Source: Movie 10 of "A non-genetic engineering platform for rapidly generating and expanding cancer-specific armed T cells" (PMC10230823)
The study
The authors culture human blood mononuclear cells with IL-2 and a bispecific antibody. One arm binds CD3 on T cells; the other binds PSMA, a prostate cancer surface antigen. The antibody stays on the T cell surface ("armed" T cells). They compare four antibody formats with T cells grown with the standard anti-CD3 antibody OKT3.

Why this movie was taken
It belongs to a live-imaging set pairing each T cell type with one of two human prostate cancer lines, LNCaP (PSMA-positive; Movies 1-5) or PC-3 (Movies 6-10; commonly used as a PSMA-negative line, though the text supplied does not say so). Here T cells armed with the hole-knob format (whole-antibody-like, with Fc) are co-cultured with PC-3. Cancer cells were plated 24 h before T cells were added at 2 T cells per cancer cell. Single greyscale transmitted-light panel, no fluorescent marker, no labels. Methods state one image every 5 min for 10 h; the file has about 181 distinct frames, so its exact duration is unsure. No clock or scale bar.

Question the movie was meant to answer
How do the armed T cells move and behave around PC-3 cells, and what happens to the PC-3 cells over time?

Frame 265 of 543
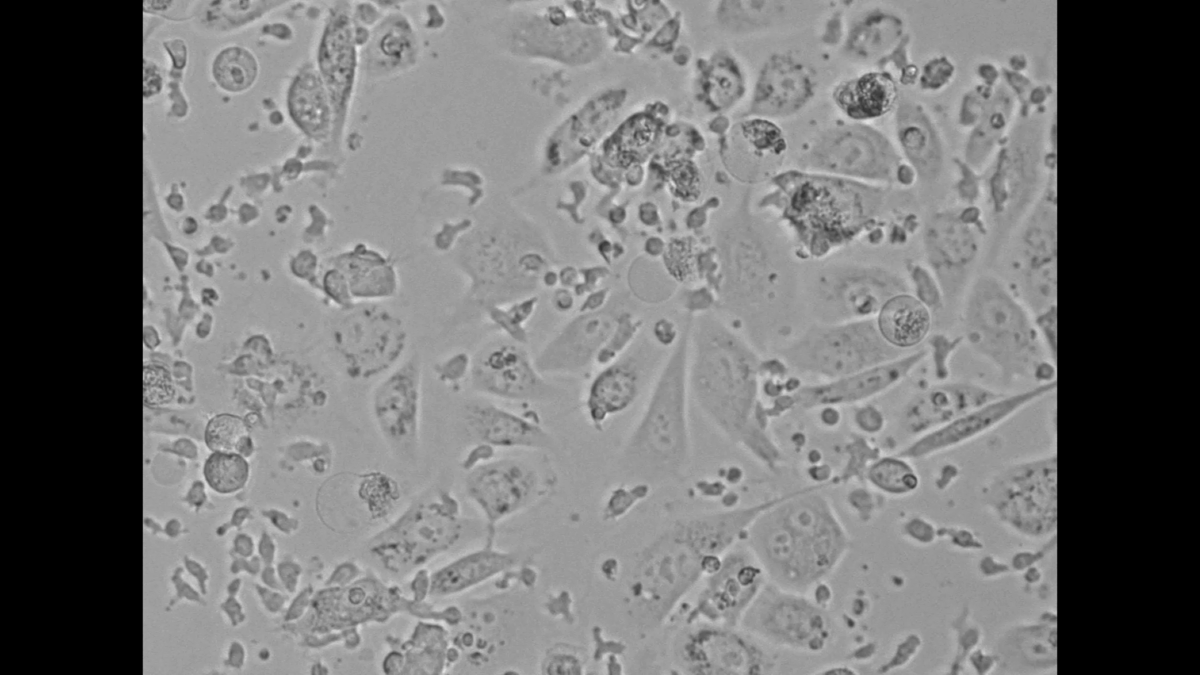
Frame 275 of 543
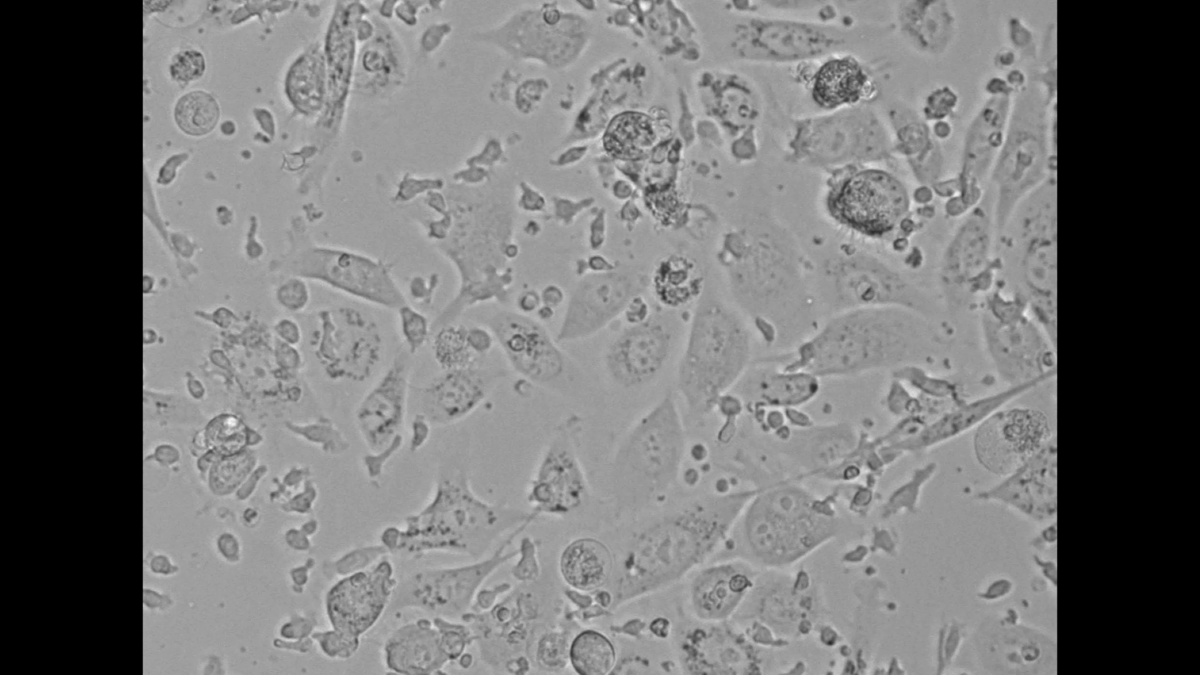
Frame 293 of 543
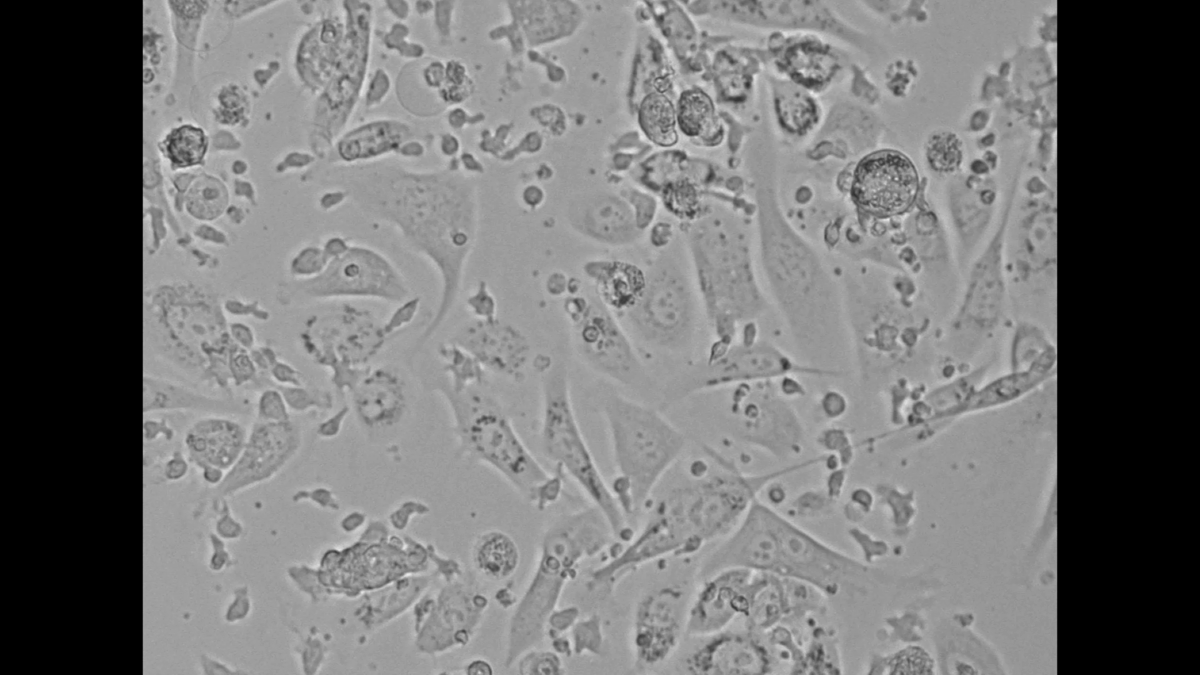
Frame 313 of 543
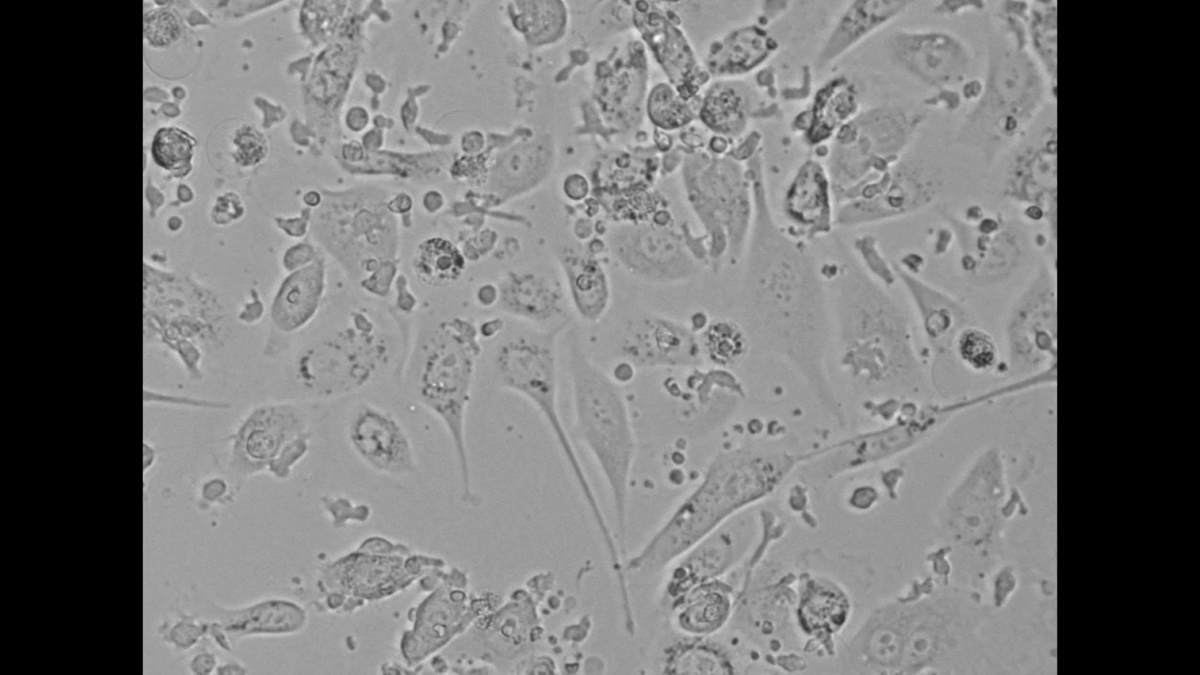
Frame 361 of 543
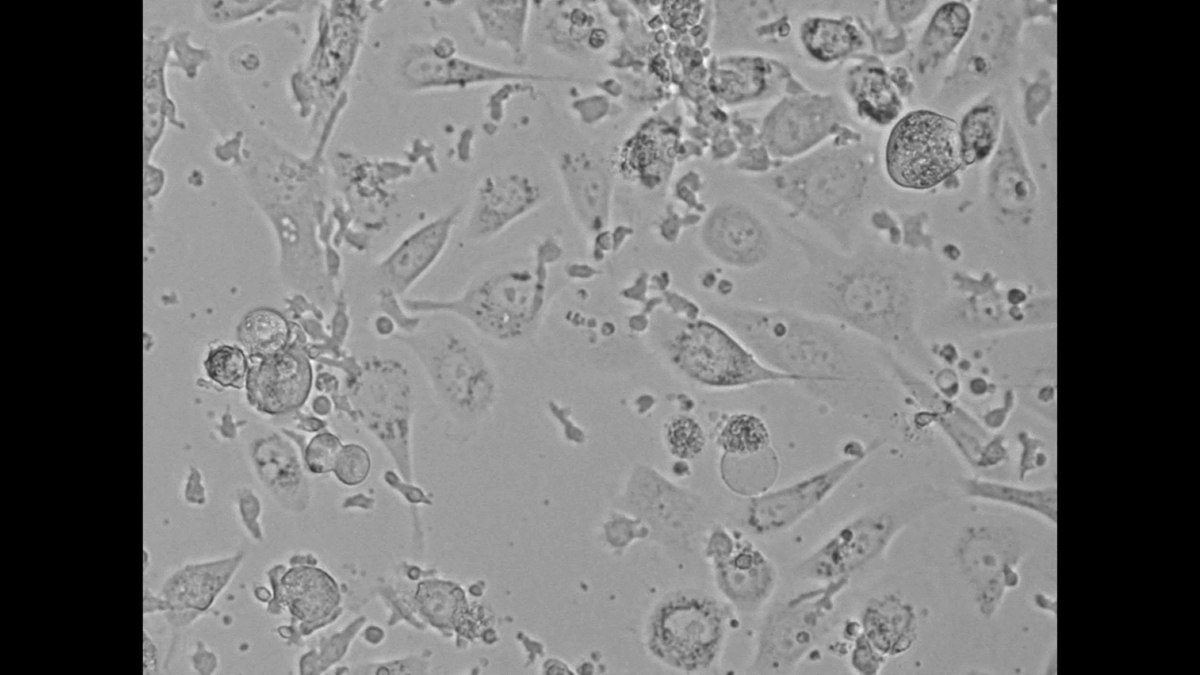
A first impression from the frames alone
Two collapses in one T cell-crowded spot on a target presumed not to display PSMA. T cells stay gathered around the same lower-left PC-3 cells for many images while neighbours meet T cells only briefly. First one cell (397) and then its partner (433) turn into ragged vesicle-covered masses, and the second has not recovered by 469. Two collapses in the most crowded spot suggest local, PSMA-independent damage. Alloreactivity, NK-type receptors and Fc or bystander effects are possible routes. Debris that attracts T cells would give the same association, and no lethal contact can be seen.

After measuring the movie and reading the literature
Two T cell-crowded PC-3 cells die
Two neighbouring prostate cancer cells that T cells clung to for hours rounded up, blistered and came loose, while at least one other crowded cell survived, so the film shows two deaths in a crowded spot but cannot show that the T cells caused them.

The cause cannot be tested here: there is no death or cytolysis marker, no blocking condition and no unarmed PC-3 control that can be trusted. What follows concerns two cells.

Both of the two named collapses are real. The movie has 181 distinct frames with jitter and focus wander but no splice. The first cell carries T cells from frames 262-265 while spread, without docked debris. It rounds by 334-340, earlier than the reader thought, turns blistered and refractile at 382-397, jumps about 125 px in one interval and is gone by 403. The dividing pair at 400-409 is another cell. The partner is adherent at 421, lumpy at 427 and blistered at 442-466. At 511 a pale balloon with a granular remnant lies in its place, so it probably lysed.

Is crowding linked to collapse? I followed 13 separable PC-3 cells between 328 and 439 by eye. Two of the three crowded ones collapsed, and the third survived at least five T cells or so and stayed intact to 403-421. None of ten less crowded cells collapsed while followed. This fits a link, but the two positives were picked for their fate, so no valid statistic follows. An automated count put the two cells in the top fifth of the field in only 10 of 23 samples, and it also marks organelles. The claim that this is the most crowded spot is too strong.

Other results cut both ways. A corpse lay on the partner about three hours before collapse, so debris may have drawn T cells. Yet one other debris-bearing cell stayed intact with few T cells. Corpses also lie where few T cells are attached. A bright, blistered cluster at left at 364-403 still holds intact round cells at 412-439, so blistered looks alone do not prove death.

Elsewhere, Movie 7 shows similar masses beside T cells, but I traced the full sequence in none of five other movies. Movies 1 and 6 look as if their cell-line labels are exchanged, an inference from morphology and format.

The paper says T cells did not attack PC-3 and plots near-zero PC-3 killing. Figure S6 could be read only as a legend. Two deaths do not contradict a bulk assay. Killing by several T cells in turn is known (PMC8410835), as is bystander killing near antigen-positive cells (PMC5570333). Verdict: two deaths seen, T cell contribution about 45%, cause undetermined, low interest.

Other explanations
1. Background or mitosis-related PC-3 death unrelated to T cells (about 35%). For: A was round for about 22 distinct frames before loss; granular corpses and a balloon appear in the centre with few or no attached T cells; corpses also appear in Movies 1, 7, 8. Against: those corpses mostly drift in with unknown history; 0 of 10 less crowded cells followed collapsed.
2. T cells drawn to debris or to already dying cells (about 15%). For: a corpse sat on B about 3 h before collapse. Against: A was crowded without docked debris; another debris-bearing cell (lower right, about x 710-790, y 575-600) stayed intact from 328 to 439 with few T cells, so debris alone did not gather a crowd or kill in that 1 case.
3. Artefact of focus, drift or superposition (about 5%). For: focus wander and drifting bodies, and the left cluster's changing brightness. Against: changes last many distinct frames and end in detachment or apparent lysis.
Alloreactivity, NKG2D, Fas/cytokine and Fc routes cannot be separated. Antigen-triggered bystander killing is less likely because no PSMA-positive cell should be in the well.

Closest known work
Nearest opened: PMC8410835 (passages). Same: several T cells, long lag, death at high local density, T cells lingering on the dead body. Differs: known antigen, damage reporters, perforin dependence tested. Left as new here: only that two PC-3 cells presumed to lack the target died in a T cell-rich spot; no mechanism.
PMC5570333 (passages): bispecific-activated T cells lyse antigen-negative neighbours over hours through ICAM-1/Fas, efficiently only near antigen-positive cells. Differs: no antigen-positive cells expected in this well.
Not opened, search results only: PMC11967296 (HER2-negative bystander killing), PMC7409228 (NKG2D ligands on prostate cancer).

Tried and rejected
A dividing and re-spreading: rejected, the pair at 400-409 is another cell. Low-threshold bright-patch event finder: mostly false tracks in busy areas, dropped; stricter rerun gave no output. Whole-field bright fraction (about 13-21 per mille main, about 4-12 in Movies 1, 7, 8): higher in the main movie but contrast and focus differ, so not used as a death measure. Automated crowding count: rough only. 'The most crowded spot' throughout: rejected, since only 10 of 23 samples reach the 80th percentile and other clumps exist. Opening figure S6: failed. No valid statistic for 2 of 3 against 0 of 10, because the two positives were preselected.

